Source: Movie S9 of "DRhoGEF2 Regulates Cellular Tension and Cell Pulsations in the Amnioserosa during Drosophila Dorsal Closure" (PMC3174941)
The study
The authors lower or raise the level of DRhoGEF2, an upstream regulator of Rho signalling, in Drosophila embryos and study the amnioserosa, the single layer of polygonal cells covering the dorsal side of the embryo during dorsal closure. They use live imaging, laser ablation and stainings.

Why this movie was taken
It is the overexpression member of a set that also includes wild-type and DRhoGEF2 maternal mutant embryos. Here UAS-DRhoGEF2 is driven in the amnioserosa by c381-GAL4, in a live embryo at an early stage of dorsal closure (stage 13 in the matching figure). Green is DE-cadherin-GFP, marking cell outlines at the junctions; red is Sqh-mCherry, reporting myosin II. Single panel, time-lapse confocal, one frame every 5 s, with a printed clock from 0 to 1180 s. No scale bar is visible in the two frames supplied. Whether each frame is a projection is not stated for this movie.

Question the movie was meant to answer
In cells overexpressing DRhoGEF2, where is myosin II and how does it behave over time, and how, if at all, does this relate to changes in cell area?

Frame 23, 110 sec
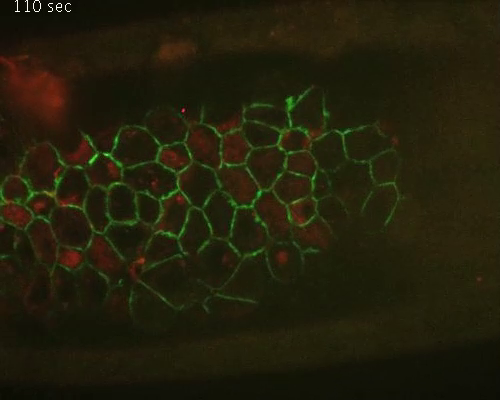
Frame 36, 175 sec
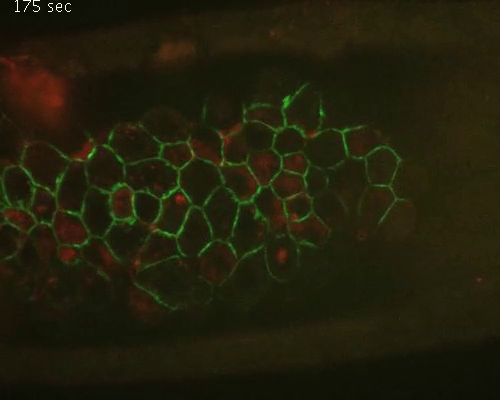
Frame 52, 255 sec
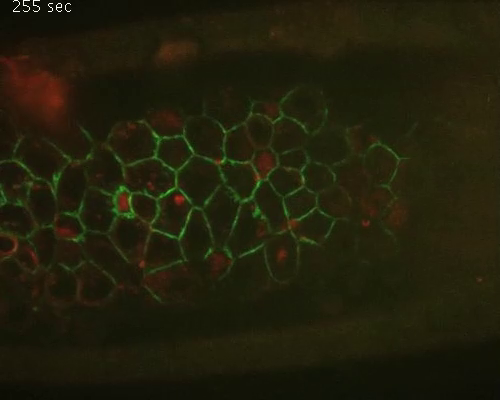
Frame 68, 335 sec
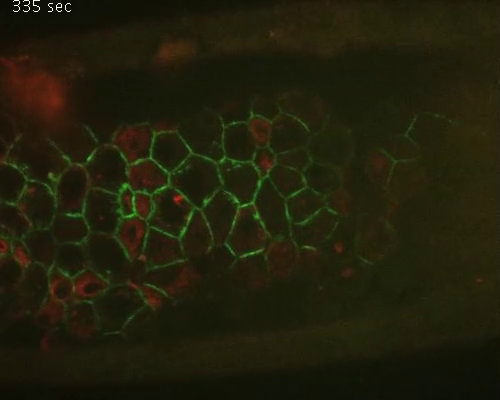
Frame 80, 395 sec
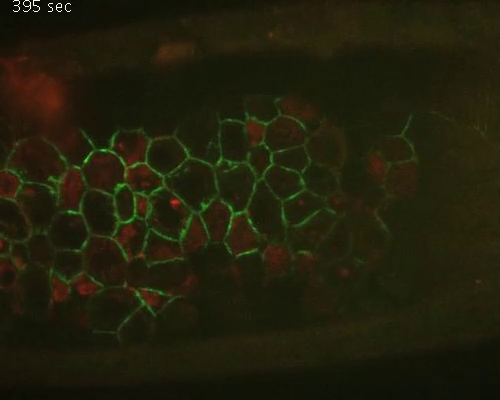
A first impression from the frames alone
A myosin focus disappears during a contraction, then reforms from an empty apex near the same corner. Seen: a compact Sqh-mCherry focus sits near one corner of this cell from about 110 s until haze spreads across the apex near 480-505 s. The apex then contracts and clears. From about 910 s a new focus grows in a nearly empty apex near the same corner and lasts to 1180 s, when haze again enters the cell. The notes explain the first focus as a remnant of network disassembly, but the second appears minutes after the apex cleared, so that cannot be the whole account. Inference: the corner may hold a lasting landmark, such as a vertex-associated Rho or actin nucleator. The cell may alternate between a focal state that widens or holds area and a distributed state that contracts, with the focus coming before spread both times.

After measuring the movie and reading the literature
Myosin spot returns in one widening cell
In fly embryo tissue with extra DRhoGEF2, one cell of 28 that could be tracked twice held a compact myosin spot while widening, with diffuse haze replacing the first spot as the cell shrank; most cells do not do this, and the spots do not mark one fixed corner.

The amnioserosa contracts in pulses of apical actomyosin. With extra DRhoGEF2, the authors say myosin first fills the apex and ends as intense central spots. The first reader saw a spot vanish during contraction and another appear later from an empty apex, and proposed a lasting corner landmark.

What cannot be settled comes first. Bleaching, a Rho sensor with myosin, ablation and z-stacks are unavailable. Wild-type comparison failed: only one cell tracked well, and it met the spot criterion twice. A census I ran as a test of generality went against it. Among 28 well-tracked overexpressing cells, spot contrast rises with area in only 3; the median correlation is -0.34. After checking images, 1 of 28 shows two clean long-lived spots: the named cell.

In that cell the sequence is real. The first spot emerges as haze clears, strengthens while area grows from about 1120 to 1680 px, then fades between frames 87 and 109 as haze rises and the cell shrinks. The apex is almost empty at frames 165-178, with sharp E-cadherin. A second spot then grows smoothly for about three minutes while the cell widens. Haze starts to return near frame 227, but the movie ends before a second complete replacement. Contrast correlates with area at +0.78 (shift P 0.01, for a cell chosen in advance because it looked striking).

One marginal cell outside the 28 shows, by eye, spot, haze, empty apex, spot and haze; a third spot follows a stretch out of plane. A dimmer neighbour probably does the same.

The corner idea is not supported. Both spots lie beside one edge, but the first is nearer the top vertex (0.45 along) and the second nearer the right (0.63). Random placement gives a pair this close about 8% of the time, and in the marginal cells spots are mid-apex by eye. A loose side preference remains possible.

What survives is narrow: a spot can form anew in a widening apex, so in this cell spots are not only what remains after contraction. A cell-specific aggregate moving through the imaged depth is less likely given sharp junctions and slow growth, but is not excluded. The source figures that show this experiment plot mean intensity or cover 100 s (Figs 5, 6); Fig 7 shows the Rho probe without myosin. The nearest opened paper has compact actin foci assembling in place under active MLCK. Cause, mechanical role and any seeding of the haze are untested. I score it as a modest, rare case of known focus dynamics.

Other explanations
Focal-plane effect, or a lasting cell-specific aggregate that leaves and re-enters the imaged depth (about 25%). For: rarity (1 of 28) suits something peculiar to that cell; marginal cells leave the plane about frames 196-211; depth sampling of this movie is not stated. Against: E-cadherin sharp while the focus is absent; growth over about 3 min; focus dims within haze rather than opening to a disc or ring. Not excluded without z-stacks or bleaching.
Remnant of network disassembly only (about 15%). For: fits focus 1 and the source text. Against: focus 2 grows after at least 70 s of empty apex.
Lasting corner landmark (about 10%). For: same edge twice. Against: different fraction and nearest vertex; P about 0.08 for one pair; mid-apex foci, by eye, in the marginal cells. A loose side preference is neither shown nor excluded.

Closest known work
Nearest: PMC3997421 (opened, passages): active MLCK in amnioserosa gives denser, compact actin foci, some assembling and disassembling in place; myosin there is in many small mobile clusters. Left as new: in one DRhoGEF2-overexpressing cell, a myosin focus regrows on the same side while the cell widens, before haze returns.
PMC3174941 (opened): same movie; spots at the end of contraction only.
PMC4718732 (opened, passages): Crumbs Y10A gives more persistent Zip::GFP foci; wild-type foci disassemble after contraction.
PMC4656187 (opened, passages): foci coalesce and disperse in anti-correlation with area; most cells here agree (25 of 28 negative), the named cell does not.
PMC7132776 (opened, passages): larval cells have periodic actin foci at polarity-linked positions.
PMC6037471, PMC6894751, PMC5783953, PMC7710677: seen as abstracts only.

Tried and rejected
A tissue-wide focus/haze rule: rejected by the census (3 of 28 positive correlations, median -0.34). The episode detector does recover the named cell (frames 19-101 and 183-234) but also fires on haze or neighbouring signal, and it excludes marginal cells. The claim that WT lacks the cycle: withdrawn, since 1 usable WT cell met the spot criterion twice. First automatic census: 458 tracks, mostly texture, not a valid count. Outlines of the two marginal cells failed, so their positions are by eye; their disc 'median' includes the focus. Spot persistence between genotypes: uninformative, WT and overexpression alike, mutant puncta more persistent. First segmentation flickered and was replaced.

